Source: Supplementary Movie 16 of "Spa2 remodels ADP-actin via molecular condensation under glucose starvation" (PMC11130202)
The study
The authors ask how yeast actin responds to sudden energy starvation, when ATP falls, and whether Spa2, a scaffold protein of the bud-tip polarisome complex, acts on actin in different nucleotide states. They use living yeast and purified proteins.

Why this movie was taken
It is a cell-free test of Spa2 fragments on ADP-bound actin. Purified rabbit muscle actin monomers (3 µM, ADP-bound; 10% labelled with Oregon Green 488, 0.5% with biotin) polymerise on a coated coverslip and are imaged by TIRF microscopy, which shows only filaments near the glass. Grey signal is actin; no Spa2 signal is shown. Four panels, left to right: actin alone; with 5 µM Spa2(1-281), a predicted disordered region; with Spa2(1-535); with Spa2(281-535). One frame every 90 s, from 3 to 61.5 min (printed clock, h:min:s). Scale bar 2 µm in the movie description, but 5 µm in the matching figure legend.

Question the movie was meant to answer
How do the number, length, brightness and arrangement of actin filaments change over an hour with each Spa2 fragment, compared with actin alone?

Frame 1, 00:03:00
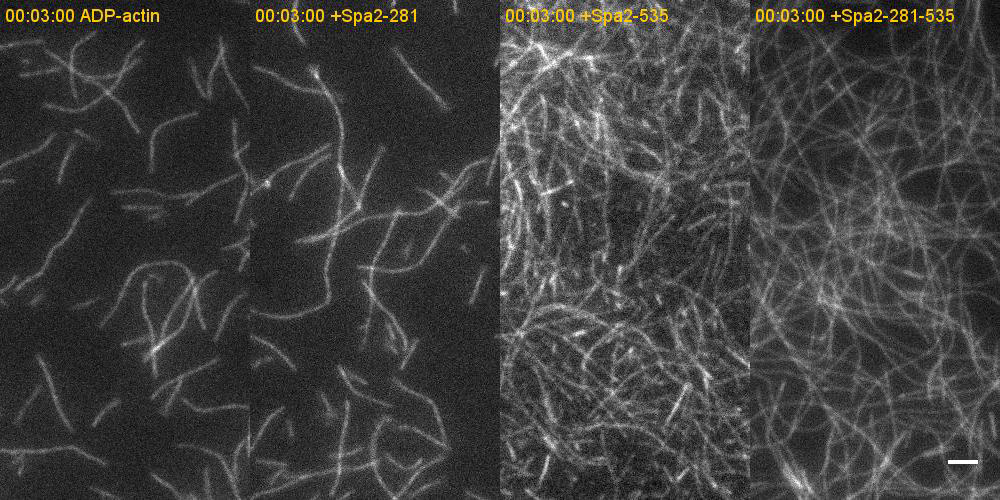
Purified actin monomers are assembling into filaments, and the question is whether pieces of Spa2 change that when the monomers carry ADP, as more of them would in a yeast cell short of ATP. ADP-actin is known to be a poor polymeriser: nuclei form slowly, and its critical concentration, near 2 µM, leaves only a modest excess at 3 µM. Without ATP hydrolysis, it should approach a plateau rather than treadmill steadily.

By 3 min, actin alone has made scattered, mostly separate filaments with wide gaps, so nucleation is evidently sparse. Spa2(1-281) leaves a similarly open field, though several filaments look longer, so the disordered region alone has little obvious effect on number. The two fragments containing residues 281-535 already have crowded surfaces. Spa2(281-535) comes with a mesh of long, thin, overlapping filaments, with a few brighter strands that may be early bundles. Spa2(1-535) comes with an equally dense but more uneven network, in which short bright rods and spots lie among curved filaments.

Region 281-535 therefore probably promotes nucleation or stabilises filaments. However, TIRF sees only the surface, so capture of filaments onto the glass could also contribute. The short bright rods might be small bundles, but one frame cannot establish that.

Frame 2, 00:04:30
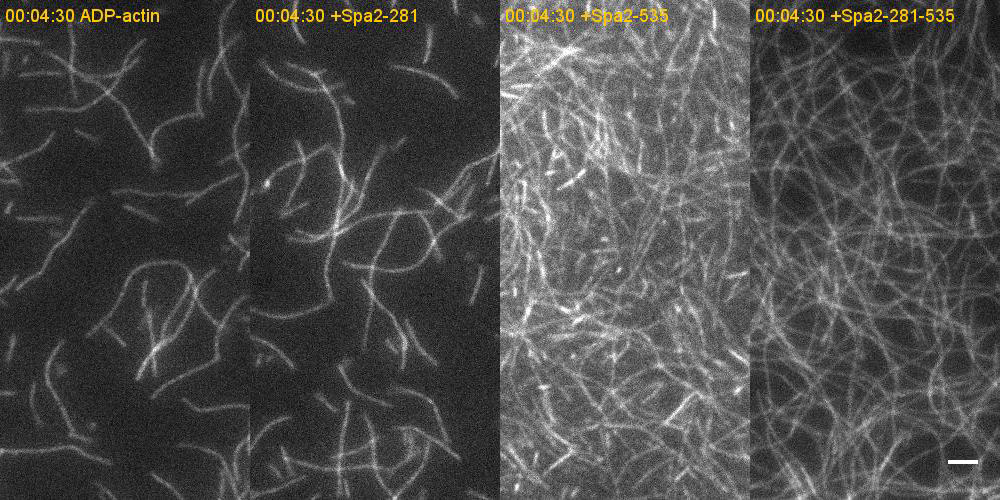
All four reactions are still adding actin slowly, and the fragments have not yet changed how it is arranged. Spa2(281-535) fills in most evenly: its mesh of long filaments gains about a tenth in signal in 90 s as thin filaments are laid across the gaps. The bright strands I flagged as possible early bundles have dimmed, so they are not yet stable structures.

Spa2(1-535) looks much brighter, but its background jumps across the whole field in this single step while the length of filament that can be traced stays about the same. A change of focus or illumination therefore explains most of it, although the open patch in mid-network does gain a few thin filaments. Short bright rods are about as numerous as before and still lie among dimmer, longer filaments; rods brighter than their neighbours may contain several filaments side by side.

Actin alone and Spa2(1-281) keep open fields, each with about a tenth more filament: many filaments hold their place, presumably tethered through biotin, while others lengthen, swing or land. That fits slow elongation with little new nucleation.

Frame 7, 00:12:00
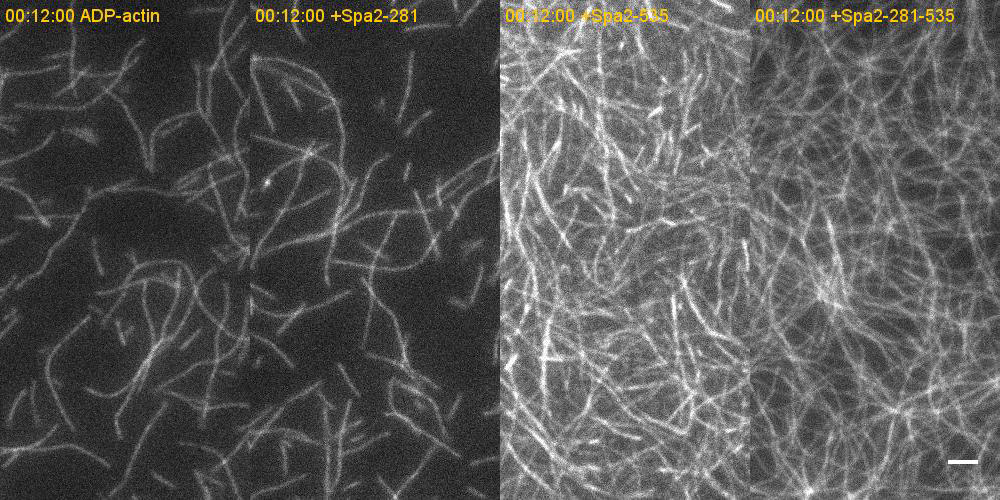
With Spa2(1-535) and Spa2(281-535), actin is still accumulating, and filaments are now starting to gather together. Under Spa2(1-535), many short bright rods appear and vanish between frames, so they are probably mobile filaments or small bundles loosely held at the glass. Along one side of the network, however, two bright strands meet by 7.5-10.5 min and share a thicker stem that is still there at 12 min, an early sign of side-by-side zippering. Elsewhere longer bright strands are only beginning to stand out, and some may simply lie closer to the glass.

Spa2(281-535) gains actin fastest, its signal rising by more than a third since 4.5 min as the gaps in its mesh fill. Filaments that already crossed in mid-field brighten into a star-like node from about 6 min, and a smaller focus lower down holds its place from about 7.5 min. With no motor present, cross-linking and zippering of diffusing filaments could gather them, but outgrowth from a Spa2 cluster, or tethering of crossing filaments to the glass, would also give a star.

Actin alone and Spa2(1-281) gain a few short filaments and some length, but stay comparatively open, as expected of slow ADP-actin assembly.

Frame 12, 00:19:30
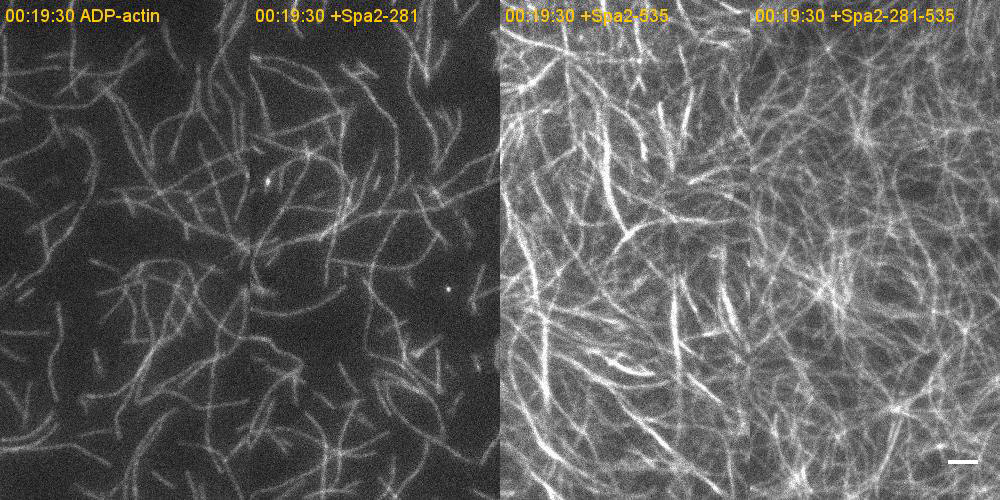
With Spa2(1-535), actin is now bundling rather than just accumulating: filaments zipper side by side into long, thick strands. In the upper part of the network, several thin filaments converge from about 13.5 min. By 16.5-18 min a strong strand has formed and meets a transverse one at a junction that still holds at 19.5 min. Fewer short rods flicker in and out, and the mesh between strands looks more open, suggesting that existing filaments are being gathered. Persistence over several frames weakens my alternative that bright strands merely lie closer to the glass.

Spa2(281-535) keeps its thin mesh and central star, while a second focus becomes clearer above it. Residues 281-535 therefore seem enough to gather filaments at nodes, but thick bundles appear only when 1-281 is attached, perhaps because the disordered region adds weak, multivalent contacts.

Actin alone and Spa2(1-281) slowly gain filaments and length; their crossings stay thin and unbundled, so 1-281 by itself still shows little effect.

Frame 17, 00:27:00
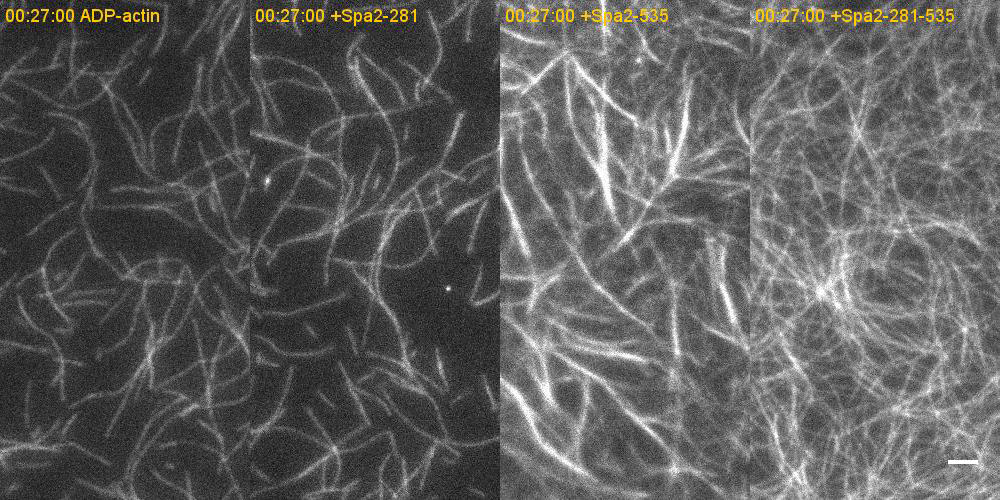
With Spa2(1-535), the actin network is coarsening: filaments already at the surface zip into fewer, thicker bundles. In the lower part of the network, several near-parallel strands at 21 min draw together by 22.5 min into bundles splayed from a shared vertex, and short rods higher up join into one thick strand by 25.5 min. The mesh between bundles thins, as expected if filaments are being redistributed rather than newly made. Zippering probably gains contacts along each filament until stiffness and surface tethers resist, leaving branched junctions.

Spa2(281-535) is nearing a plateau in surface actin and keeps its foci where they were. The focus above the star is sharpest at 21-22.5 min, with fewer filaments radiating from it by 27 min, and a lower node dims slightly, but both stay in place. Filaments thus seem to exchange around fixed points, which could be cross-linked knots or anchors on the glass.

Actin alone gains some short filaments but little total length. With Spa2(1-281), crossing filaments brighten into a star at 21-22.5 min that then disperses, so chance overlap without residues 281-535 can mimic a node for a few minutes.

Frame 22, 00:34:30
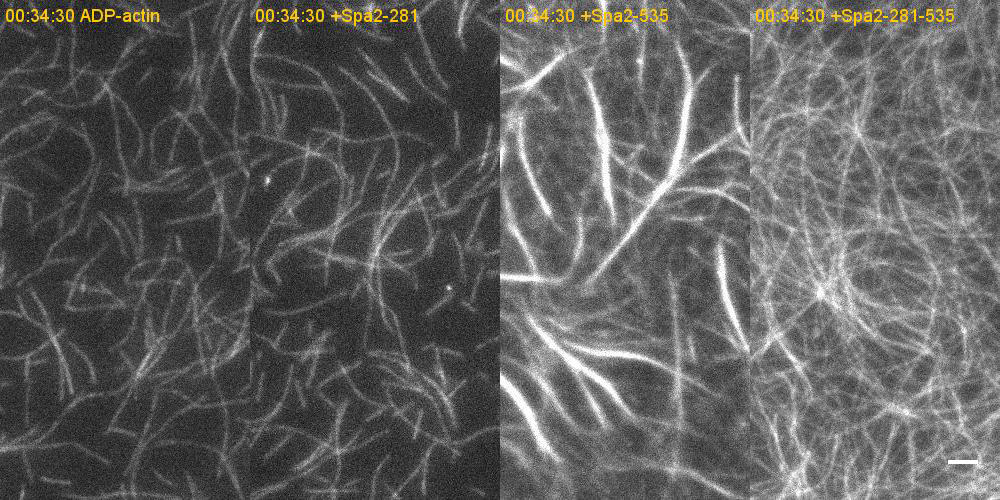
With Spa2(1-535), neighbouring bundles are now fusing into larger, branched ones. In the upper network, a diagonal strand thickens from 27 to 31.5 min, and by 34.5 min the steep bundle above has merged with it into a Y. At the junction the filaments probably zip together along a shared stem, while bending stiffness and anchoring keep the arms apart. A long thin strand crossing the diagonal's lower end persists to 30 min, then loses its far portion by 31.5 min; it may have been pulled into a bundle, broken, or left the TIRF layer. Below, the splayed bundles thicken where they converge, and the fine mesh thins further, again favouring redistribution over new assembly.

Spa2(281-535) keeps its mesh and central star, but a bright streak beside the star at 28.5 min soon fades, supporting reversible cross-links.

Actin alone stays sparse. With Spa2(1-281), several filaments converge in mid-field from about 31.5 min and still do at 34.5 min, but stay thin, so this may be weak association or chance crowding.

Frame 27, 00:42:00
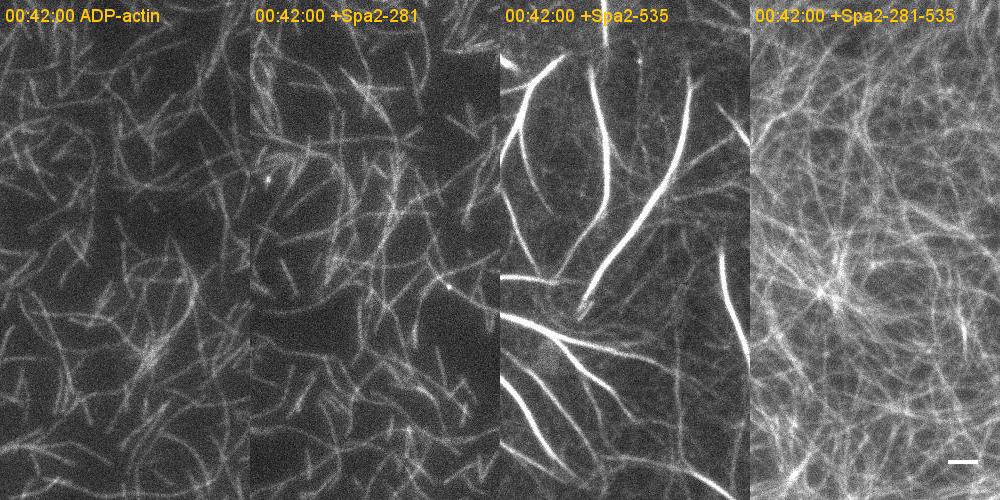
With Spa2(1-535), actin bundles are now joining end to end as well as side by side, building longer, continuous cables. A gap below the steep central bundle is bridged from 36 to 39 min, leaving a bent strand that reaches the transverse bundle beside it. The diagonal's stem grows brighter and extends downward, while the side arm of its Y fades, probably as filaments shift into the stem or leave the surface. In the lower fan, the shared stem swings to a flatter angle by 37.5 min and keeps its forks, so junctions can pivot without coming apart. The surrounding mesh keeps thinning, although focus drifts to 40.5 min and is restored at 42 min, which makes the bundles look thick and then narrow.

Spa2(281-535) keeps its mesh, the central star and the smaller foci above and below it, without thick cables. With Spa2(1-281), the mid-field convergence loosens, favouring chance crowding. Actin alone, however, holds a thin crossing cluster throughout, so a lasting focus need not mean cross-linking; tethering could also preserve overlaps.

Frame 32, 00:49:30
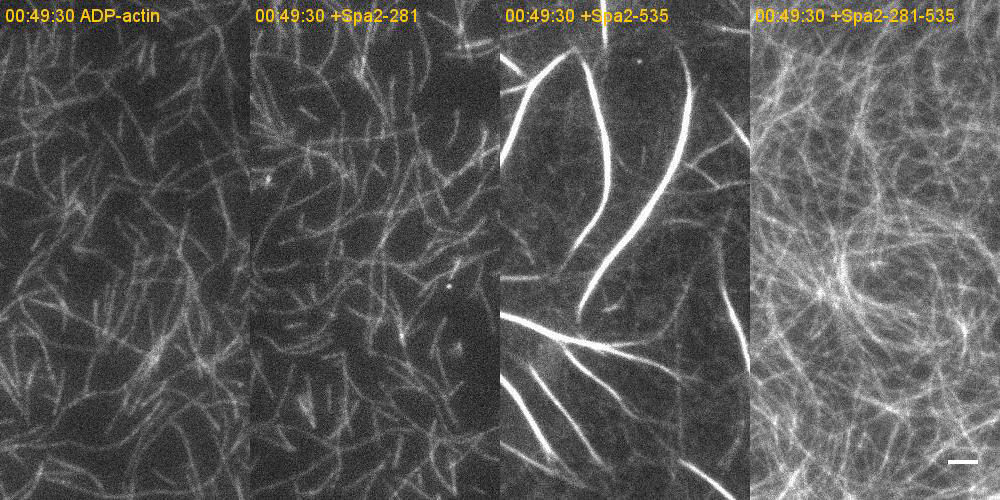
With Spa2(1-535), bundling is slowing: the area of thick bundle barely changes and remodelling moves to forks and ends, probably because few free filaments remain within reach. Next to the steep central bundle, a forked neighbour has closed by 43.5 min into one thick bundle, leaving its other arm behind as a thin remnant that fades. At 43.5 min the top of the central bundle splits, with one strand to this neighbour and one to the strand above; by 45 min the first has become an arch that is still there at 49.5 min, and the second is faint. The frayed lower end of the longest bundle closes into one taper by 46.5 min, consistent with zippering. Links also fail: the transverse bundle shortens and dims by 48 min, and the central strand no longer reaches it, so the continuous cable I described was temporary. Detachment, severing or movement out of the TIRF layer could explain that loss. The lower fan keeps its forks.

Spa2(281-535) keeps its central star, and curved filaments beside it gather into a brighter arc by 49.5 min, still without thick cables.

In actin alone and Spa2(1-281), short, parallel groups appear and rearrange within a frame or two, so alignment there probably reflects loosely tethered filaments rather than stable bundles.

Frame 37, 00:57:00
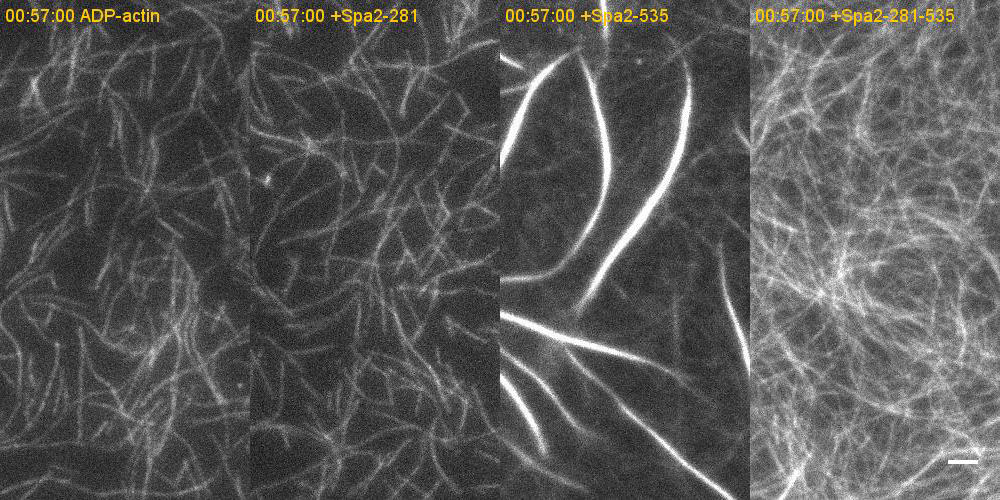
With Spa2(1-535), the thick bundles are now remodelling mainly by joining at their ends. In the lower fan, a side branch and a separate bundle beyond its tip become one long strand by 52.5 min, and it holds. The steep central strand, which had lost its link to the transverse bundle, bends towards it and rejoins by 55.5 min as a smooth curve. Mobile tips probably explore nearby space until their filaments overlap and are cross-linked again, so a lost link can be restored. Meanwhile the fan stem's upper fork disappears by 52.5 min, as do thin side strands off the longest bundle; they may have zippered in or left the surface.

Spa2(281-535) keeps its central star, but the arc beside it loosens by 57 min, again suggesting reversible cross-links.

With Spa2(1-281), a parallel group gathers at 54-55.5 min and disperses by 57 min. Actin alone also stays thin, without lasting bundles.

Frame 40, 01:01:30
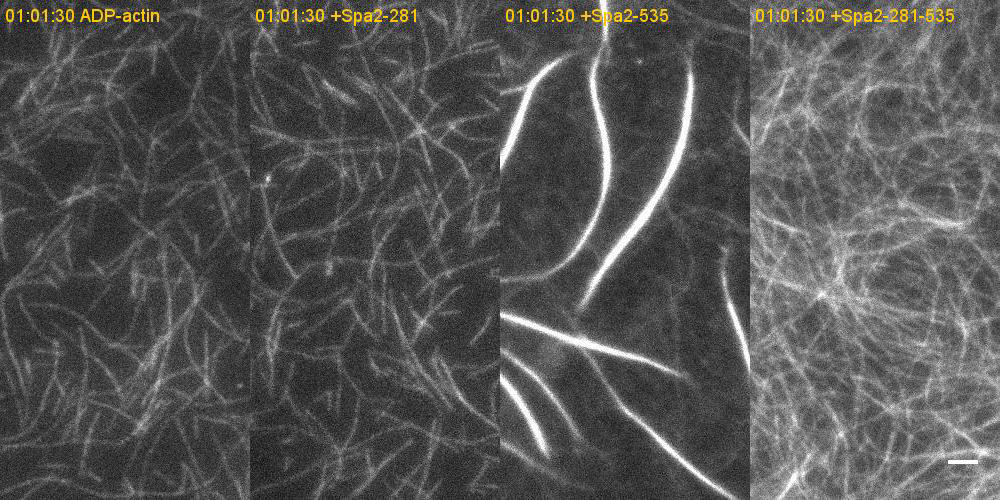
With Spa2(1-535), bundles are still exchanging partners at their ends an hour in, while their thick shafts barely change. The upper tip of the steep central strand has let go of its neighbour by 58.5-60 min, leaving a gap at the top of the arch. By 61.5 min it has bent away and joined the strand above, to which a faint link had remained, making a longer, smoothly curved cable. Cross-links at tips are probably few enough to let go, whereas those along a shaft act together and hold. In the lower fan, the stem's faint, frayed tip becomes a brighter, narrower taper, consistent with zippering.

Spa2(281-535) keeps its mesh and central star; the arc stays loose and the focus above the star weakens, still without thick cables. Spa2(1-281) forms a brief parallel group at 60 min that rearranges. Actin alone stays thin, but by now it and Spa2(1-281) each show roughly twice the filament length they had at 3 min, most of it gained before about 40 min, in many short filaments.

Overall, region 281-535 is associated with dense surface actin, but lasting thick bundles appear only with both regions joined. Without a Spa2 signal, direct cross-linking remains an inference.

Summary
ADP-actin nucleates slowly and, at 3 µM, only modestly exceeds its critical concentration. Alone, it formed thin, separate filaments whose total surface length roughly doubled, mostly before about 40 min, through many short additions. Spa2(1-281) gave a similar population. With either fragment containing residues 281-535, the surface was already crowded by 3 min, so that region probably promotes nucleation, stabilises filaments or captures them at the glass.

The two crowded networks then diverged. Spa2(281-535) went on filling in, its signal nearly doubling by about 25 min before levelling off, and stayed a mesh of thin filaments. A star-like node brightened from about 6 min and lasted to the end; smaller foci also held their places for most of the hour while filaments and arcs around them came and went. With Spa2(1-535), short bright rods were most numerous near 12 min. Strands began to zipper along one side by 7.5-10.5 min and more widely from 13.5 min, and bundles merged into thick, branched cables by 34.5 min as the mesh emptied. After about 45 min remodelling was mostly at bundle ends, where links failed and re-formed. Actin was therefore probably redistributed into bundles, although filament loss or movement beyond the TIRF layer could also thin the mesh.

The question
Partly answered. The arrangement is clear: only Spa2(1-535) gives lasting thick, bright bundles (34.5, 49.5 and 61.5 min), Spa2(281-535) gives a dense mesh with nodes, and Spa2(1-281) resembles actin alone. Surface filament density is high early with both fragments containing 281-535 (3 min), while actin alone and Spa2(1-281) fill in slowly (compare 3 and 42 min). The paper's Movie 12 shows the same ranking at only 10 nM Spa2: by 10 min both fragments with 281-535 carry several times more filament than actin alone, and 1-281 little more. In its Movie 19, ADP-Pi-actin with Spa2(1-535) starts sparse and forms no comparable thick bundles by 58.5 min, so early crowding and bundling seem to depend on the nucleotide. Individual lengths and true numbers cannot be read in the crowded panels. Filament width is near the diffraction limit only if the bar is 2 µm. Brightness cannot be compared rigorously: thick bundles saturate, and with Spa2(1-535) the background jumps at 4.5 min and focus shifts at 42 min. One field per condition, without Spa2 signal, cannot separate nucleation from surface capture or prove direct cross-linking.

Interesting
1. *Forks resolve into cables.* With Spa2(1-535), the Y at 34.5 min has largely become one smooth cable by 49.5 min, and the lower fan has lost most of its branches by 61.5 min. Zippering may drive junctions towards unbranched bundles. Moderately sure of the change, less of the cause; two-colour filaments would show whether arms zip in or detach.

2. *Shafts outlast tips.* Thick shafts barely change after 45 min, while ends swap partners: the steep strand's tip is linked both to its neighbour and to the strand above at 43.5 min, forms an arch with the first from 45 min, and has changed to the second by 61.5 min. Many weak contacts may hold collectively. Fairly sure of the pattern; labelled Spa2 with photobleaching recovery, or dilution of free Spa2, would test it.

3. *Several fixed nodes.* With Spa2(281-535), the central star and at least three smaller foci stay in place for most of the hour while filaments around them rearrange. They could be Spa2 clusters that nucleate or capture filaments, cross-linked knots, or simply tether points on the glass; actin alone also keeps one crossing cluster. Sure of the fixed positions, unsure of the cause; imaging labelled Spa2 in many fields, with filament growth directions, would distinguish these.

